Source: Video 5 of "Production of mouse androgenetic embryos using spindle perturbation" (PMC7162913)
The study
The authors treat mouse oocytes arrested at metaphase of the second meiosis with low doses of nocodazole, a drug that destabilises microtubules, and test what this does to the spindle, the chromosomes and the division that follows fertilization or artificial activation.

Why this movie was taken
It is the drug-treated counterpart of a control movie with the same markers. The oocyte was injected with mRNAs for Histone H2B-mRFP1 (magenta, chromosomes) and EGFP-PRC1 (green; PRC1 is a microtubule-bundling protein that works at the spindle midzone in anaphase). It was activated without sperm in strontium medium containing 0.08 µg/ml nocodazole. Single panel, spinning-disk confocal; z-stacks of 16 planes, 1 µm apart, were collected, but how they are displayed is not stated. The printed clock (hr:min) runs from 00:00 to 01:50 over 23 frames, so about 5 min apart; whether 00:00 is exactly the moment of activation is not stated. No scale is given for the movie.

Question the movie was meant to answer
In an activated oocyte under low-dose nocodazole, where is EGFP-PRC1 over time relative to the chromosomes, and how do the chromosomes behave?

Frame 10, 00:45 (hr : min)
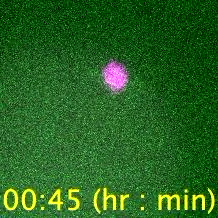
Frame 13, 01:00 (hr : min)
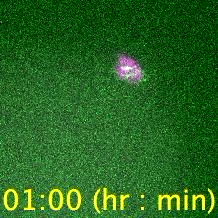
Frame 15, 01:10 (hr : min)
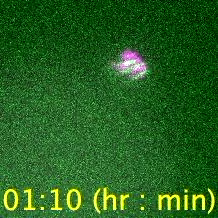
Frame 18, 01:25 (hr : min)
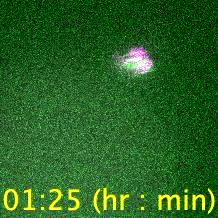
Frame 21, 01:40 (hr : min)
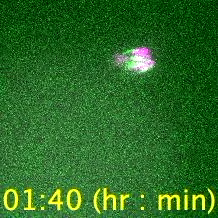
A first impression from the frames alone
All chromosomes move outward together without first separating into two sets. Seen: from about 00:50 to 01:15 the whole H2B-mRFP1 mass moves from inside the egg's faint outline to beyond the line of the neighbouring surface. It stays there to 01:50, with the small side cluster included, while its own length barely changes during the move. Known: in a normal meiosis II division only one set ends up in the polar body, and in mouse eggs cap protrusion over chromosomes can occur with a disrupted spindle. Inference: cortical protrusion may be uncoupled from segregation, so one protrusion could collect the entire maternal genome and leave an egg without maternal chromosomes if it closes. The faint cytoplasmic edge may also recede or dim, which would exaggerate the movement.

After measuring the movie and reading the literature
Drug-treated egg pushes out all its chromosomes
In a mouse egg given a low dose of a microtubule drug, the chromosomes never part into two sets and the visible mass is carried out past the egg surface, which is the main published result of the source paper.

Not tested, and needed for the full claim: no membrane or actin marker, no chromosome count, and no view of closure in this egg. What follows is narrower.

When a mouse egg resumes meiosis it should part its sister chromatids and discard one set in the second polar body. In this nocodazole-treated egg they do not part, and the visible mass moves outward together.

One histone-labelled object is found in 23 of 23 frames. The same measurement finds two sets in 3 of 3 control eggs and a single mass in 3 of 3 other drug-exposed eggs. Against the fitted green edge, the centre of the mass goes from 9 pixels inside at 00:50 to 22 outside at 01:15, and stays out.

Several measurements weaken the size of this move. The absolute position depends on contour level, and at the lowest level the mass never leaves, though movement is outward at 4 of 4 levels. The 00:50 start is an inward dip after an earlier approach to the edge. Only about 21 pixels is motion of the mass in the image. The circle method also fails as an absolute measure in Video 6. Bright-field Video 2 is the firmer case: the mass goes from 24 pixels inside to 5 outside and sits in a polar body by eye.

No second set is seen. Copies placed in the egg were found 33 of 33 times down to a tenth of the brightness, but only 10 of 33 at a twentieth. A half-set in the displayed area is excluded; one or two stray chromosomes are not.

The reader's inference, that protrusion can proceed without segregation and collect the maternal genome, is supported for these four eggs. It is not universal: at this dose 44 of 66 fertilised eggs were androgenetic and 22 were not. Actin as the driver and PRC1 as the trigger remain inference.

This is the source paper's headline. The abstract states it, Fig. 3g prints this oocyte with its polar body outlined, Fig. 4 models it, and the supplement calls the chromosomes unsegregated. Protrusion after nocodazole in mouse eggs, demecolcine protrusions in pig and extrusion without segregation in worms are older or parallel relatives. The finding is real, correctly read and already published, so interest as a lead is low.

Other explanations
1. Edge recession or dimming: contributes about a third of the measured shift. As sole cause about 0.03; the mass itself moves about 21 px and cytoplasm does not dim.
2. Whole-egg rolling: likely adds to the motion before f11 (axis turns from -41 to +44 degrees between f8 and f11). Not directly testable, as the cytoplasm carries no trackable texture. As sole cause about 0.05.
3. One set left in the egg outside the planes: no split is seen in 23 of 23 frames, the stack was set to cover the spindle, and a half-set implant is found 33/33. About 0.03. One or two stray chromatids left behind: about 0.15, not excluded.
4. Protrusion without closure, with later regression: this movie ends before closure can be judged. About 0.07; the authors draw a closed polar body at 100 min.
5. Limited separation inside the protrusion: compatible with the main explanation; patches divided by PRC1 stripes stay one object.

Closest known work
Nearest: PMC7162913 (source, opened in full): same oocyte, same observation, same inference. Nothing is left as new.
PMC3179692 (opened, passages): mouse egg cap protrusion persists after nocodazole disrupts the spindle; protrusion the same, whole-genome extrusion not shown in the passages read.
PMC7571700 (opened, passages): worm klp-18 mutants form a ring and extrude chromosomes without segregation; same kind, different organism and cause.
PMC3953396 (opened, passages): demecolcine makes a protrusion holding all maternal chromosomes in pig oocytes, removed by pipette rather than self-completed.
PMC2938347 (abstract only): drug-induced protrusion in goat oocytes through MPF and actomyosin.

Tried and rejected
Unmasked circle fit: jumpy in f21-23, replaced by masked fits. First Video 2 fit gave radius 143-151 px and left at most 40% of chromosome pixels outside; the drawn egg is about 130 px, so it was biased. A refit with less blur gave R 128-138 px and 73% outside at the end; both show outward movement. Video 6 circle values rejected as an absolute measure (raised, dim pole). H2B intensity was not used to count chromosomes: up to 27% saturated pixels and display jumps at f9 and f15. Distances stay in pixels.

